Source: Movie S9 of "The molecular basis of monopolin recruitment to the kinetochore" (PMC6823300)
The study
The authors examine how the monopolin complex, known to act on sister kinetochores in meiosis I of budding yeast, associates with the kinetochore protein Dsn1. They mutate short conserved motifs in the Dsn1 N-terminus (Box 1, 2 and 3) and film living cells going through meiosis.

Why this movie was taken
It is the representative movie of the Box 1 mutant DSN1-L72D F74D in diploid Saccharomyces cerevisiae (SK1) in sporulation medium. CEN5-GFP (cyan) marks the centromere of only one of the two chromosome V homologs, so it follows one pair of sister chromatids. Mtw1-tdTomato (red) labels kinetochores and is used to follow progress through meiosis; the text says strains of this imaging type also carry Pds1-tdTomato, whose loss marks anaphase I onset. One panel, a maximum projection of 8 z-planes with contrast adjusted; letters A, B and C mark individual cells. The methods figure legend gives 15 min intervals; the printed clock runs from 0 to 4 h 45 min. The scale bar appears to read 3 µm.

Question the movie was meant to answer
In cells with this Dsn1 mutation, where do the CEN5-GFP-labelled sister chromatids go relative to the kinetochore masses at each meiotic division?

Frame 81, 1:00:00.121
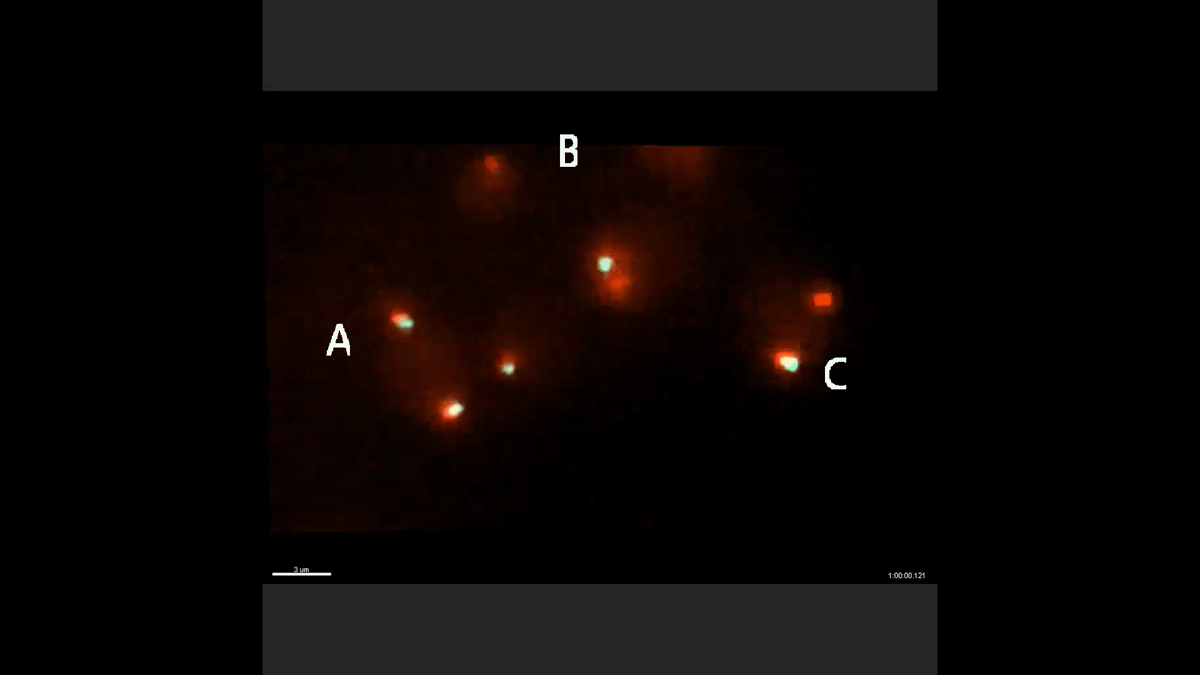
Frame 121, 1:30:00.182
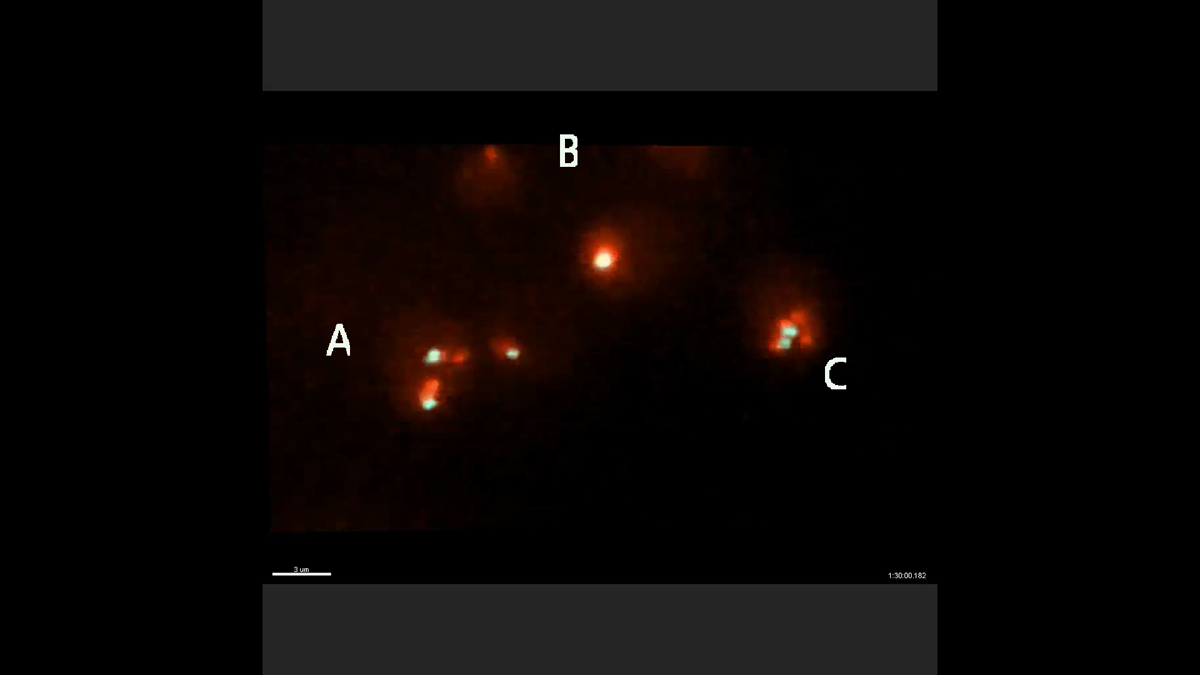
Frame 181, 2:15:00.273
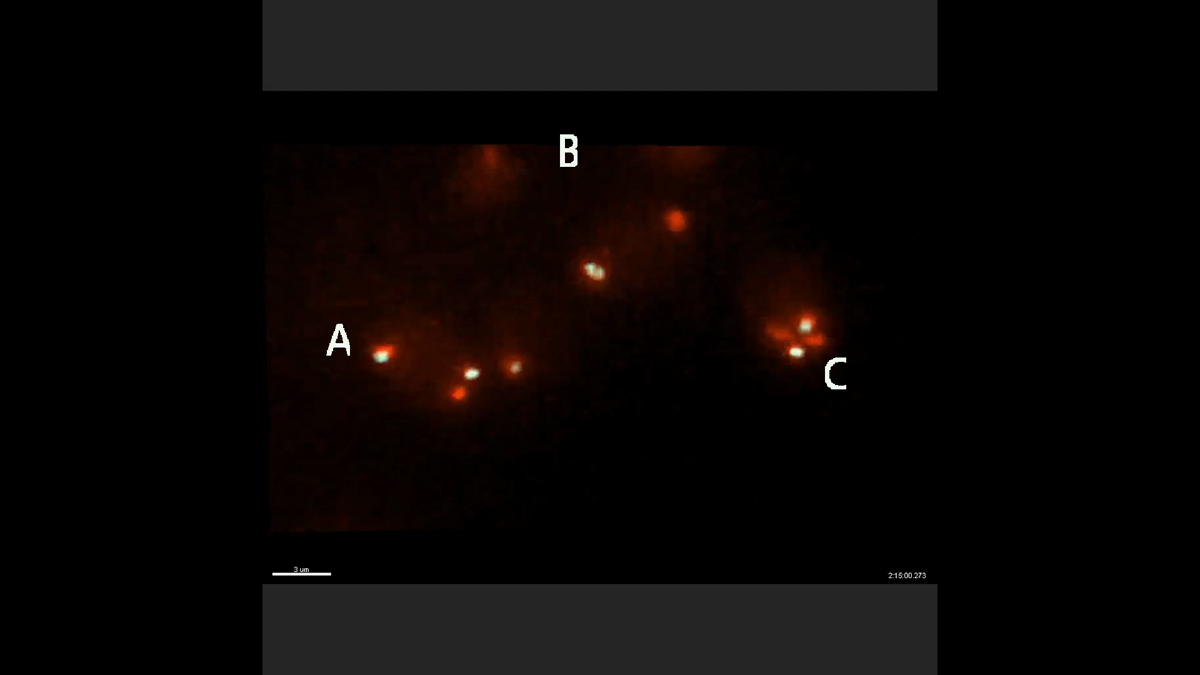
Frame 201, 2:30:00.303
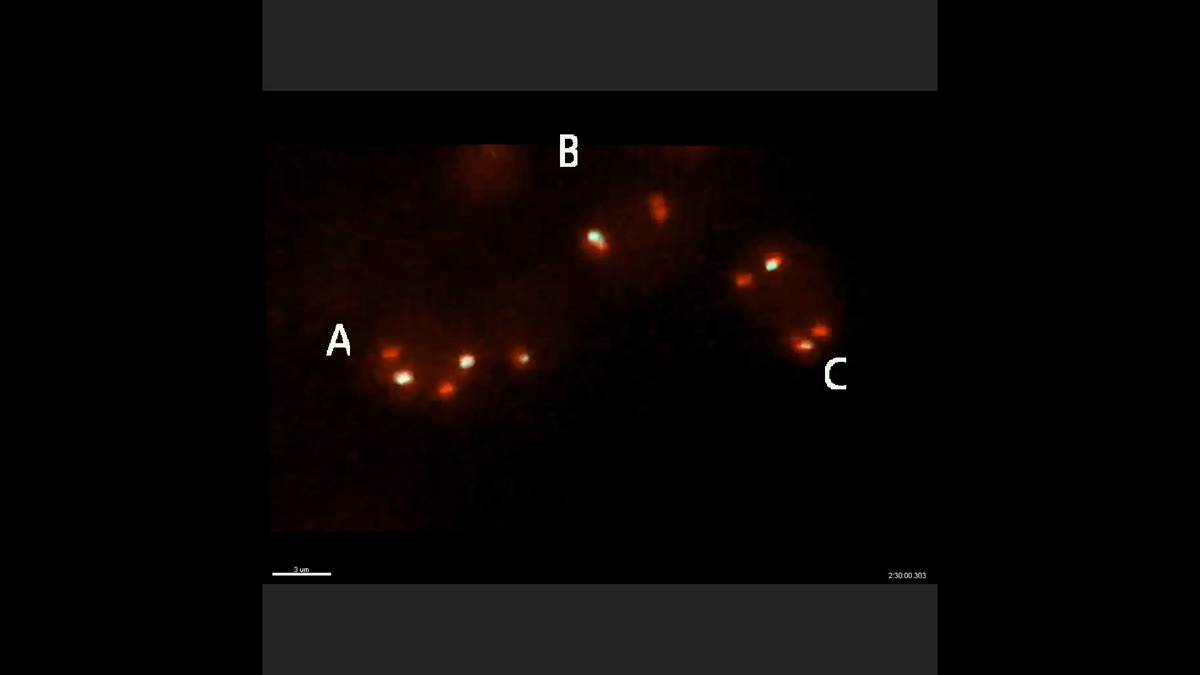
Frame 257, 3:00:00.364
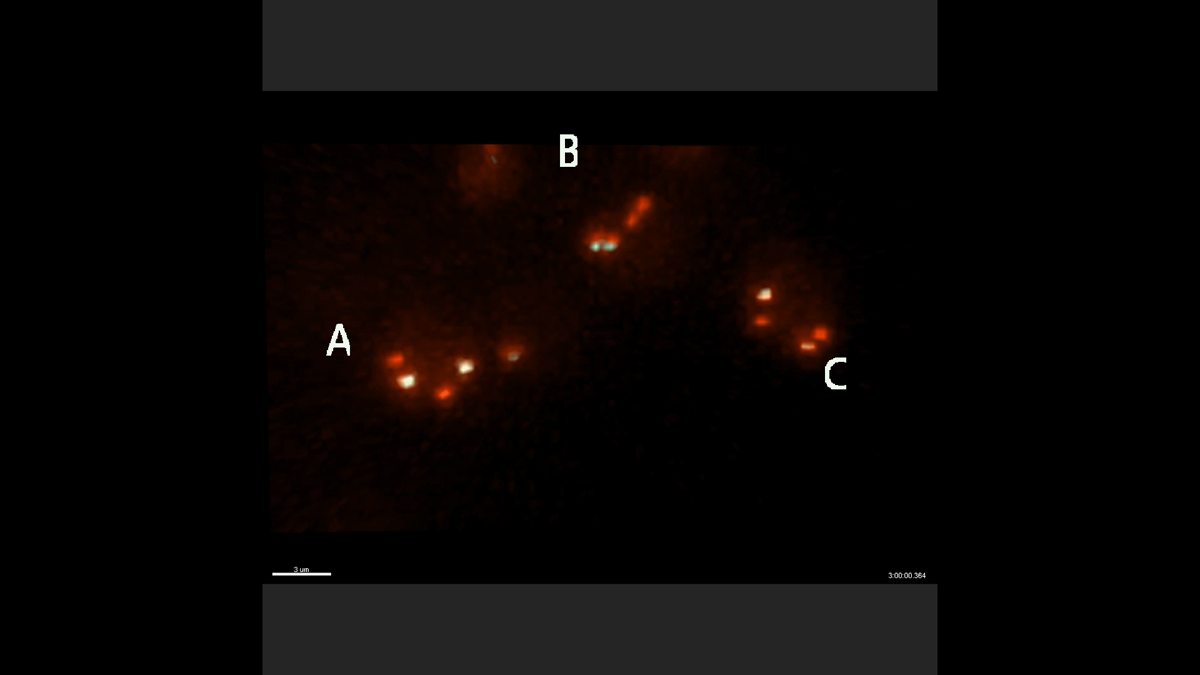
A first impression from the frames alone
A lone labelled chromatid appears to change ends of its meiosis II spindle. Seen: at 1:30 and 1:45 the CEN5-GFP focus lies at the outer (left) end of the upper Mtw1 pair, with the GFP-free cluster on the inner side toward the neighbouring spot. At 2:00 the order is reversed: the GFP-free cluster is on the outer side and CEN5-GFP is on the inner side, a move of roughly 1.5 µm by each. The lower pair keeps its order and the nearby unlettered focus barely moves, so field drift does not explain it. Known: a chromatid whose sister left at anaphase I cannot come under bi-oriented tension, and Aurora B/Ipl1 destabilises tensionless attachments. Inference: the lone chromatid may have detached and recaptured on the other pole before anaphase II. This would be direct evidence of continued error correction on an uncorrectable attachment. The main alternative is a half turn of this spindle alone, which would swap both ends. Cluster identity across 15 min is inferred, not tracked.

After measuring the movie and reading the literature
Apparent chromatid pole switch is a tracking ambiguity
In one dividing yeast cell a tagged chromosome seems to jump to the other end of its spindle between two pictures taken 15 minutes apart, but the four moving dots can be joined up in several ways, so a switch of poles is not shown.

The claim cannot be tested properly in this movie. A pole switch needs marked poles, kinetochore clusters that can be followed, and more than one event. There is one event, in one cell, between two stills 15 minutes apart, with no pole marker.

What is seen is real. In cell A at 1:30 and 1:45 the labelled centromere lies at the left of the upper kinetochore pair; at 2:00 it lies at the right. Joined as the reader joined them, the labelled end moves 1.33 µm, the unlabelled end 1.52 µm, and the pair turns 164°. Field drift is under a pixel.

What is not shown is a change of pole. The reader's linking is the cheapest, but joining the two unlabelled clusters the other way costs only 15% more movement and removes the half-turn (104° and 51° instead). A third reading puts both labelled sisters on one spindle crossing the other; no step then exceeds about 70° and nothing swaps ends. The chromatid would then not be alone. That fits the paper's remark that sisters split and re-associate, with cohesion lasting until anaphase II, but not the kinetochore masses that are each already double while still over 3 µm apart at 1:15.

Do spindles turn this much? The evidence is mixed. In five cells with a single labelled focus, mostly before anaphase I, 16 of 36 steps reached 90° and five reached 150°, though this includes movement of the locus. In cell A by the reader's pairing, 2 of 6 pair-steps reached 90°, counting the event itself. Against this, separated masses after anaphase I were steadier: 0 of 9 usable steps in three cells reached 90°, and S8 cell C gave 1 of 6, with no end swap. So a half-turn is unusual too; I do not claim it happened.

A chromatid switching alone would not by itself move the unlabelled cluster, whereas a turning spindle moves both. Brightness could not identify the clusters. My inference is that spindle rearrangement with ambiguous linking explains the images, about 85%; a true switch is about 7-8%.

The paper scores this strain only at anaphase I (Fig. 5c; legend); Figs 3, 4 and 7 and the supplement passages read add no meiosis II tracking. My searches found no report of such a switch, but this movie supplies no evidence for one. Cause and mechanism are untested.

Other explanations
1. Half-turn of the upper spindle with all its kinetochores. For: both ends move similarly; cheapest linking; fits two left-right axes of 4.3 and 4.6 µm at 2:15. Against: 164° in one step, matched by 0 of 15 post-anaphase I steps in other cells. About 45%.
2. Exchange of GFP-free clusters between pairs (turns 104° and -51°). For: linking cost only 15% higher. Against: its pairs are just 1.2 and 0.5 µm long at 2:15, when the cell seems to elongate. About 12%.
3. Cross pairing: both GFP sisters on one spindle. For: axis steps of at most about 70°; X-shaped final layout; 4.8 and 4.2 µm axes at 2:15; the paper reports GFP splitting and re-association. Against: at 1:15 each anaphase I mass is already double while more than 3 µm from the other, as if each builds its own spindle. About 28%.
4. True pole switch by a lone chromatid. For: known tension-dependent correction; GFP did change ends under the cheapest linking. Against: 1 event, 0 of 1 repeats, no pole marker. About 8%.
5. Drift, splice or bleed-through: excluded by; under 2%. Undetermined: about 5%.

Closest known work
Nearest: PMC6823300 (source, opened): same strain and marker; GFP splitting and re-association. A lone chromatid changing poles in meiosis II would be new relative to it, but is not shown here, so nothing new remains.
PMC6547162 (passages opened): mam1Δ cells biorient sisters in meiosis I while cohesion persists; no meiosis II tracking of lone chromatids in the passages read.
PMC12405888 (passages opened): early sister centromere separation in SK1/Y55 clb4Δ; says monopolin-mutant sisters separate at meiosis II timing; no pole switching in the passages read.
PMC10903472 (opened; only abstract and opening seen): mitotic yeast error correction of tensionless attachments.
PMC8003821 (passages opened) and PMC8061696 (abstract only): detachment and centromere oscillation, fission yeast meiosis I.

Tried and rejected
Drift and splices: no. Mtw1 brightness as cluster fingerprint: the upper GFP-free cluster integral runs 67, 48, 93 over 1:30-2:00 and contrast is adjusted, so it cannot tell a turn from a switch. First turning control had misplaced crops and was replaced by a check, where S8 D and S1 A gave no usable steps. Post-anaphase I turning control came out against frequent large turns (0 of 9 usable steps >=90°) and is reported as such. S5 A and S9 C meiosis II tracking: not linkable; the printed letter contaminates S9 C. Literature searches returned no direct report of lone chromatids switching meiosis II poles in budding yeast, but cover only titles and abstracts of open papers.

